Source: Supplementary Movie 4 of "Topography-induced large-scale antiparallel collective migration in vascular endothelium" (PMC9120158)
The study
The authors culture human umbilical vein endothelial cells (HUVECs) on fibronectin-coated PDMS carrying parallel microgrooves, an idealised mimic of extracellular matrix topography. They track nuclei by live imaging to study how cells move, alone and in monolayers, and compare the measurements with a physical model.

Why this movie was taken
It shows the movement of one individual cell on microgrooves, to help decide how cells should be represented in the model. The nucleus is stained with the live dye Hoechst (blue); the cell body and grooves are not labelled. The red line is not explained; it is probably the tracked path of the nucleus. Single panel. The paper takes the groove direction as the x-axis, so the grooves probably run horizontally here. Groove size is not given for this movie; other single-cell recordings used 5 µm-deep grooves. The printed clock runs from 0 to 975 min, 66 frames, 15 min apart. No scale is stated.

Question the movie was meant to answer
How does an individual endothelial cell move on microgrooves over time?

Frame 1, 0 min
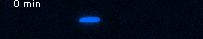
A single endothelial cell from an umbilical vein lies on fibronectin-coated silicone ridges, and only its nucleus is reported, by Hoechst bound to DNA. In endothelial cells generally, integrins grip fibronectin, actin polymerisation pushes out a protrusion, and actomyosin pulls the rear forward; the nucleus is carried along through its links to the cytoskeleton, so its position stands in for the cell's. On grooves, other work shows that endothelial cells elongate along the ridges, a response called contact guidance (PMC5372752). Grooves set an axis but need not favour either way along it, so the experiment asks whether a lone cell, free of neighbours' pushing and pulling, keeps one heading, reverses or stalls.

At the start the cell is in interphase or close to it, with one compact, unsplit nucleus. The nucleus is drawn out nearly four times longer than wide, along the probable groove direction, so the cell is probably already spread and aligned. In HUVECs on 5 µm grooves, nuclei often sink into a groove and become this elongated, and they can do so with actin disrupted (PMC11923911). Confinement in a groove is therefore a strong candidate for the shape here, though squeezing by aligned actin cables could add to it; the frame cannot separate them. No other nucleus lies in the strip shown, but it reaches less than one nuclear length to either side, so neighbours farther off cannot be excluded. The nucleus is nearly symmetric end to end and no track exists yet, so the cell's front and rear remain unknown.

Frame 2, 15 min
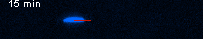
The cell has a heading, at least for now: its nucleus has moved about three-quarters of its own length toward one end of the probable groove axis, with almost no sideways shift. If endothelial nuclei stretched like this are about 20–25 µm long, that is roughly 1 µm/min, brisk for such a cell. This makes it likely that the cell was already polarised, with actin-driven protrusion and new adhesions dominating at the end it now moves toward and myosin helping to release the other. Alternatively, the nucleus may have slid forward within an elongated cell body; without a body label, one step cannot exclude this.

The nucleus keeps nearly the same length and width, so whatever holds it narrow also lets it travel lengthwise. The new line matches the nuclear displacement, supporting its reading as the track. With only two positions, it says nothing yet about persistence.

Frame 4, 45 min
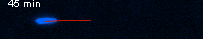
The cell is holding its heading: two more steps carry the nucleus the same way, making three in a row, and it now lies about two nuclear lengths from its start. Sideways drift is only a small fraction of nuclear width. A nucleus sliding inside a stationary body becomes less likely, though a very long cell could still allow it. More probably the whole cell is crawling, with protrusion and new adhesions kept at one end, perhaps by sustained Rac activity there, while Rho-driven myosin contraction frees the other.

Progress is uneven: the nucleus covers a little over half its length in the first step, then about four-fifths. A rear adhesion that held and then released could do this, as could fluctuating protrusion. The nucleus also becomes blunter in front and more tapered behind, perhaps because actomyosin squeezes its rear or trailing attachments drag on it; a slight tilt or local ridge contact could look similar.

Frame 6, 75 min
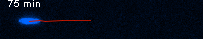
The cell keeps its heading but moves more slowly: two further steps carry the nucleus the same way, making five in a row, yet it advances only a little over a quarter of its length and then nearly half, against about three-quarters per step earlier. Direction and speed therefore seem partly separable here. The front–rear polarity has probably survived while traction or rear release weakened; a trailing adhesion that held on, or a pause in protrusion, could each do this, and the partial recovery in the second step fits either. The nucleus lagging briefly within the cell body is also possible, although at about three nuclear lengths from the start, sliding alone is now harder to credit.

The sideways wobble is less than a tenth of the nuclear width, so the cell stays on its line, as expected under contact guidance. The blunt-front, tapered-rear nuclear shape weakens but can still be made out. The nucleus is also becoming wider, by roughly a tenth since the start, with nearly all of the gain on one flank and no change in length. It may be spilling partly over a neighbouring ridge or flattening as lateral squeezing relaxes; a slight roll could look similar.

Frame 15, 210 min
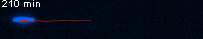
The cell has nearly stalled: in 135 min its nucleus gains only about a quarter of its length, after covering roughly three lengths in the first 75 min. It first creeps on in the old direction, then slips slightly back by 150 min, advances about a quarter-length by 180 min, and by 210 min has lost roughly half of that gain. The earlier slowing therefore now looks like the start of a stall, and my suggestion that front–rear polarity survived it is less secure. Protrusion and adhesion at the two ends may now be nearly balanced, so the nucleus rocks in a tug-of-war. Nuclear repositioning inside a paused body would look the same. The movement stays almost confined to the probable groove axis, so alignment outlasts net travel.

The nucleus goes on widening until 120 min, to about a fifth more than at the start, mostly on one flank. By 150 min it has narrowed again to its starting width or a little less, and it stays so, with its length unchanged throughout. The narrowing is thus a return to the earlier shape. In other HUVECs on 5 µm grooves, nuclei pass in and out of the grooves over hours, and come partly out onto a ridge in between (PMC11923911), so a brief partial exit and re-entry may be what happened. A change in actin squeezing or a roll could also do it. The stall persists after the narrowing, so nuclear shape alone did not hold the cell back.

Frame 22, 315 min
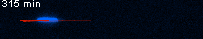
The cell has reversed: after holding still until 240 min, its nucleus heads back along the line it came by and by 315 min has regained about one nuclear length of the roughly three it had travelled. The stall now looks like a transition between headings, not a pause in one persistent run, so the early polarity probably did not survive it. The old rear has probably become the front, with Rac-driven protrusion and new adhesions growing there while contractility shifts to the other end. Over this distance, a nucleus moving back inside a long, stationary body remains possible.

The return is uneven: over a third of a length between 240 and 270 min, two short creeps, then about half a length in the last step. Stick-and-release of the new trailing adhesions would fit. The nucleus stays narrow, elongated and aligned without turning, as expected if the grooves set an axis but leave both directions open.

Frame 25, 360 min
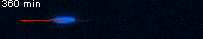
The cell is sustaining its reversal: its nucleus keeps going back along the line it came by and has now recovered nearly two of the roughly three lengths travelled outward. The new polarity has therefore probably stabilised, with protrusion and adhesion maintained at the former rear. The larger the distance recovered, the less likely it is that the nucleus is only sliding within a stationary body, though a very long cell could still allow some of it.

The return is slower than the early outward run and still uneven. The nucleus advances about a fifth of its length, then over two-fifths, then only about a seventh. This supports the earlier stick-and-release idea, but bursts of protrusion, or a nucleus catching up with a smoothly moving body, would give the same record.

The nucleus stays on its line to within about a tenth of its width, and remains elongated and aligned, as expected if contact guidance still constrains the cell to its axis in either direction.

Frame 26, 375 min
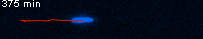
The cell has surged along its return path: in this one step its nucleus covers about four-fifths of its own length, after only about a seventh in the step before. That matches the fastest outward steps, so the return is no longer uniformly slower than the first run, and this cell can move equally fast both ways along the probable groove axis. A large jump straight after a near-halt favours stick-and-release: adhesions at the new rear probably held while tension built, then let go under myosin contraction. A nucleus catching up inside a body that had already moved ahead would look the same.

The nucleus has now recovered nearly all of the roughly three lengths travelled outward and lies less than half a length from its start. It retraces the old line with almost no sideways shift and keeps its length, so this faster movement brings no lasting stretch and stays within the same contact guidance.

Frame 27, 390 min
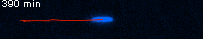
The cell is now running fast on its reversed heading and has overshot its origin: the nucleus covers a little over nine-tenths of its own length in this step, the largest yet, and ends about half a length or more beyond where it began. The reversal is therefore more than a return along the old path, because the nucleus is now on a stretch it had not visited during the movie.

Two large steps in a row weaken my reading of the 375 min surge as a single snap after adhesions let go. Recoil should fade quickly, so sustained protrusion and new adhesion at the front, with steady myosin-driven release behind, probably now drive the cell. A nucleus still catching up with a long body could account for part of it.

The nucleus stays elongated and aligned and drifts sideways by only a small fraction of its width, so contact guidance probably still holds at this speed.

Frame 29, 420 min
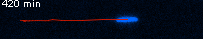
The cell is persisting on its reversed heading well past its origin: its nucleus advances about half a length, then roughly two-thirds, and now lies over one and a half lengths beyond where it began. Both steps are shorter than the last, but neither approaches the earlier near-halts. Four substantial steps in a row further weaken the idea of a single recoil. The nucleus has now moved about five lengths from its farthest outward point, so catching up within a stationary body cannot easily explain the run; the whole cell is very probably crawling.

The cell has probably consolidated its new front, with protrusion and adhesion turnover keeping pace with rear release. In other migrating cells, fast actin flow helps maintain polarity, so faster cells keep their heading longer; this run would fit, but actin is not seen here. The nucleus keeps its elongated shape and shows almost no sideways drift, consistent with continued contact guidance.

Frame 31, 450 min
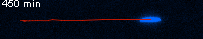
The cell keeps its reversed heading but slows again: the nucleus advances about 0.7 of its length by 435 min, then only a little over a third by 450 min. It now lies nearly three lengths beyond its origin, roughly matching its outward excursion on the other side, and about six lengths from where it turned.

The last step is the shortest since the run accelerated at 375 min. A similar drop preceded the earlier stall, so the front may be weakening as protrusion or rear release falters. Equally, trailing adhesions may simply be holding for a while, as the near-halt before the 375 min surge suggested, or the nucleus may lag briefly within an advancing body. One short step cannot separate these. If speed does help maintain polarity, as in other cells, a sustained slowdown should make another reversal more likely.

The nucleus keeps its length and orientation with almost no sideways drift, so slowing along the probable groove axis does not loosen contact guidance.

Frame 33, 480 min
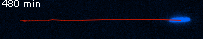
The cell has kept its reversed heading and regained speed, so the slow step at 450 min was a brief dip and not, as I had feared, the start of another stall. The nucleus advances about 0.6 of its length, then about three-quarters, and now lies a little over four lengths beyond its origin and about seven and a half from where it turned. This run has therefore carried the cell more than twice as far as the outward run seen in the movie.

The front–rear polarity has probably outlasted a passing weakness in protrusion or rear release. Speed recovers over two steps without an outsized jump, which fits fluctuating protrusion somewhat better than a snap of held adhesions, though 15 min sampling could hide one, and a nuclear lag within an advancing body also remains possible.

The nucleus keeps its length and alignment with negligible sideways movement, so contact guidance still appears to hold.

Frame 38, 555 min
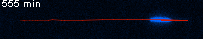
The cell has reversed a second time and now heads back in its original outward direction. Its nucleus gains a last 0.4 length by 495 min, slips back about a tenth by 510 min, then moves about 0.4 length per step and by 555 min has retraced about one and a quarter lengths. This turn took about 30 min, whereas the first followed a stall of over two hours, so polarity need not decay slowly before it flips. A rival protrusion at the old rear may have won quickly, or the front may have lost its grip. Contact with a neighbour beyond the view could also have turned the cell.

Three similar steps argue against simple recoil, which should fade, though sliding within a long body remains possible over this distance. My 480 min reading was too confident: recovered speed did not secure the heading. The nucleus stays elongated and nearly on its line, so the cell again reverses without leaving the probable groove axis.

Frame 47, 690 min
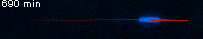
The cell has not turned its second reversal into a run: its nucleus rocks along the probable groove axis, gaining only about half a length in 135 min. It advances slightly by 570 min, then slips back nearly 0.4 length in a single step to 585 min and takes three small steps, of about an eighth of a length each, to regain that by 630 min. A second single-step slip, of about 0.3 length, follows by 645 min. This time the nucleus recovers the loss in one step of nearly 0.4 length and gains nearly 0.3 more by 690 min.

Protrusion and adhesion at the two ends are probably again nearly balanced, with contractile pull alternating between them. Slow gains lost in one step would fit a weak new front that loads gradually and then lets go, while the opposite end, still attached, pulls the nucleus back; two slips are too few to be sure. The nucleus shuttling within a paused body, pulled by actomyosin or microtubule motors, would look the same. My 555 min reading treated the flip as complete too soon; the new polarity was probably not yet stable.

The gains since 645 min favour the original outward heading, but they are little larger than the rocking. The nucleus stays elongated and aligned, so guidance persists without a stable front.

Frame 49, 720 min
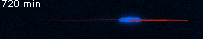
The cell has now turned its second reversal into a run: its nucleus advances a little under 0.4 of its length, then about 0.55, in the original outward direction. Together with the gains since 645 min, this makes about one and a half lengths without a backward slip, well beyond the earlier rocking. The tug-of-war has probably been resolved in favour of one end, where protrusion and new adhesions now outpace those at the other and let myosin pull the rear free. The build-up over several steps fits a front that strengthens gradually better than a single snap of held adhesions. Nuclear shuttling within a paused body becomes less likely, though not excluded.

The nucleus has retraced about 2.7 lengths from its second turning point and remains roughly two short of its origin. Like the first, this reversal became a sustained run only after a long spell of indecision, so the quick flip at 510 min was not the whole turn. The nucleus stays elongated and nearly on its old line.

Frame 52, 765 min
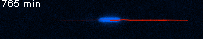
The cell is settling into a slower, remarkably even crawl in its original outward direction. Its nucleus advances about 0.3 of its length in each of the three steps, down from about 0.55 in the step before, so the front I described at 720 min as gradually strengthening has not kept gaining speed. The near-constant pace fits protrusion, adhesion turnover and rear release in rough balance better than the stick-and-release suggested earlier, though 15 min sampling could smooth out small jerks.

The nucleus has gone about two and a half lengths since 645 min without a clear backward slip, and is about 3.6 from its second turning point, roughly one short of its origin. Shuttling inside a paused body is therefore harder to credit. The heading holds at well under half the peak speed of the earlier run, so in this cell persistence does not simply follow speed. The nucleus stays the same length and aligned, consistent with continued contact guidance.

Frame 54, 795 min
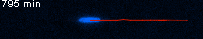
The cell keeps its original outward heading, but its even crawl has broken into a surge and a near-halt. The nucleus covers about 0.7 of its length by 780 min, more than twice each of the three steps before, then only about 0.2 by 795 min. My 765 min reading of balanced protrusion, adhesion turnover and rear release therefore described a passing phase. A single large step that fades at once is what stick-and-release predicts: trailing adhesions probably held while tension built, then let go under myosin contraction. A brief burst of protrusion, or the nucleus catching up with a front already ahead, would give the same record.

The nucleus is now about four and a half lengths from its second turning point and back at its origin, so the cell has very probably crawled this far as a whole. The short last step cannot yet distinguish a pause from another stall. The nucleus stays on its old line without lengthening or drifting sideways, consistent with continued contact guidance.

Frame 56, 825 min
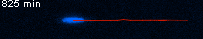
The cell has come out of its near-halt still heading in the original outward direction, so the short step at 795 min was a pause and not the start of another stall. The nucleus advances about 0.4 of its length, then a little over a third. It is now about 5.2 lengths from its second turning point and roughly three-quarters of a length past its origin, back on ground it crossed in the first run. The front has probably survived the pause, with protrusion and adhesion turnover again matching rear release. Two similar steps fit this better than another snap of held adhesions, though the preceding surge could still have been one.

In epithelial cells on narrow fibronectin tracks, a deposited footprint that includes fibronectin and laminin favours movement over ground already visited, and cells tend to turn back at its edge (PMC8257581). A similar trail might help here, but it is not visible, and grooves alone could produce this route. The nucleus stays elongated and aligned without sideways drift, consistent with continued contact guidance.

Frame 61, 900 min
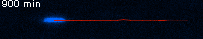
The cell keeps its original outward heading but drops to a creep before picking up again. The nucleus advances only about 0.1–0.2 of its length in each of the four steps to 885 min, about half a length in an hour, then over a third by 900 min. The pace I described at 825 min as restored did not last. Unlike the earlier stalls, this slow spell shows no backward slip, so the front has probably stayed dominant while protrusion or rear release weakened. The larger last step could be a trailing adhesion letting go, renewed protrusion or the nucleus catching up.

The nucleus is now about 1.6 lengths past its origin, on ground the first run crossed several times faster. Fixed groove shape therefore cannot alone set speed; the cell's internal contractile and adhesive state probably matters more. Any deposited matrix trail has not sped this passage, though it could still bias direction. Nuclear length and alignment hold, consistent with continued contact guidance.

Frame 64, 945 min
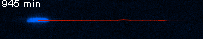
The cell keeps its original outward heading, but the pick-up I reported at 900 min was premature. Its nucleus falls back to about a tenth of its length by 915 min, then gains a little under 0.3 and nearly 0.4. The larger step at 900 min was therefore an isolated pulse, as a trailing adhesion letting go or a short protrusion burst would produce. The newer rise builds over two steps, which fits a front gradually regaining traction slightly better than one snap of held adhesions, though nuclear catch-up remains possible. Again there is no backward slip, so one end has probably stayed dominant.

The nucleus now lies about 2.3 lengths past its origin, near where the first run began to slow before its stall. This time the cell is gaining pace there, which weakly argues against a fixed local obstacle and for a change in its internal state. Nuclear length and alignment hold, consistent with continued contact guidance.

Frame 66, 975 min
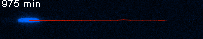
The cell ends the movie still crawling in its original outward direction, but in pulses: its nucleus advances only about a tenth of its length by 960 min, then about a third by 975 min. The gain in pace I read at 945 min was therefore another passing pulse, and it no longer argues against a local obstacle. Alternating near-halts and larger steps since 885 min fit repeated holding and release of trailing adhesions, pulsed protrusion, or the nucleus catching up within the body. The absence of backward slip suggests that one end remains the front.

The nucleus now lies about 2.7 lengths past its origin, just short of the first turning region, so whether the cell would reverse there again is unknown. Over 975 min, this cell made two sustained reversals and varied widely in speed, while its nucleus stayed elongated and almost on one line. The probable groove axis thus constrained orientation far more tightly than heading or speed, as expected if contact guidance fixes an axis while front–rear polarity remains switchable.

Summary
A lone endothelial cell crawled back and forth along one axis, with its Hoechst-stained nucleus standing in for the unlabelled body. In such cells generally, actin-driven protrusion and integrin adhesion to fibronectin advance the front, myosin frees the rear, and grooves align the cell. The nucleus moved about three of its own lengths outward by 75 min, then crept and rocked until 240 min. It reversed, accelerated at 375–390 min to about 0.9 length per 15 min, passed its origin, and turned again at 495 min, over four lengths beyond it. After an early retreat it rocked from 555 to about 645 min, with two abrupt slips backward, then made a slower, pulsed run that had nearly reached the first turning region at 975 min. Front–rear polarity probably switched twice, each time with a spell of near-balance between the two ends. The nucleus stayed elongated and within about 5° of one axis throughout, consistent with contact guidance fixing an axis but not a heading.

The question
This cell moved almost one-dimensionally, in long runs separated by stalls and two sustained reversals, at very uneven speed. For this nucleus the answer is clear: 0–75 min shows the outward run, 75–240 min the stall, 240–495 min the reversed run, 495–690 min the second turn and rocking, and 690–975 min the return. The frames at 315, 450, 765 and 975 min show these opposite journeys on nearly one line. For endothelial cells in general the answer is partial: this is one cell, with unseen body and grooves and no single cell on a flat surface to compare. It suggests a model cell as an elongated, aligned particle with switchable polarity, but cannot establish switching rates.

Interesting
First, the nucleus reversed without rotating, after stalling before the first turn and rocking after the second. The two ends may compete for polarity until one wins. In epithelial cells on fibronectin tracks, a reporter of active Rac and Cdc42 is high at the front during runs, and reversing cells briefly resemble static cells that have active poles at both ends (PMC8257581). I am confident of the reversals, less so of the mechanism. A Rac activity sensor with a membrane label, or local optogenetic Rac activation, could test it.

Second, speed varied several-fold over the same ground. Some near-halts came just before a large step (360–375, 885–900 min), as stick-and-release predicts, but others were followed by more creeping, and slow and fast steps did not alternate reliably within the runs. Internal contractile and adhesive state may still set the pace. My confidence in stick-and-release is low at 15 min sampling. Imaging paxillin, actin and nucleus every minute, with mild myosin inhibition, could test it.

Third, the nucleus widened by about a fifth up to 120 min, mostly on one flank, as the cell slowed and stalled, and was back near its starting width by 150 min with its length unchanged. HUVEC nuclei move in and out of 5 µm grooves over hours, and travel faster while inside (PMC11923911), so it may have spilled partly onto a ridge and returned. Yet the stall outlasted the widening, and width did not track speed across the movie. My confidence is low; three-dimensional imaging of nucleus, actin and ridges would tell.

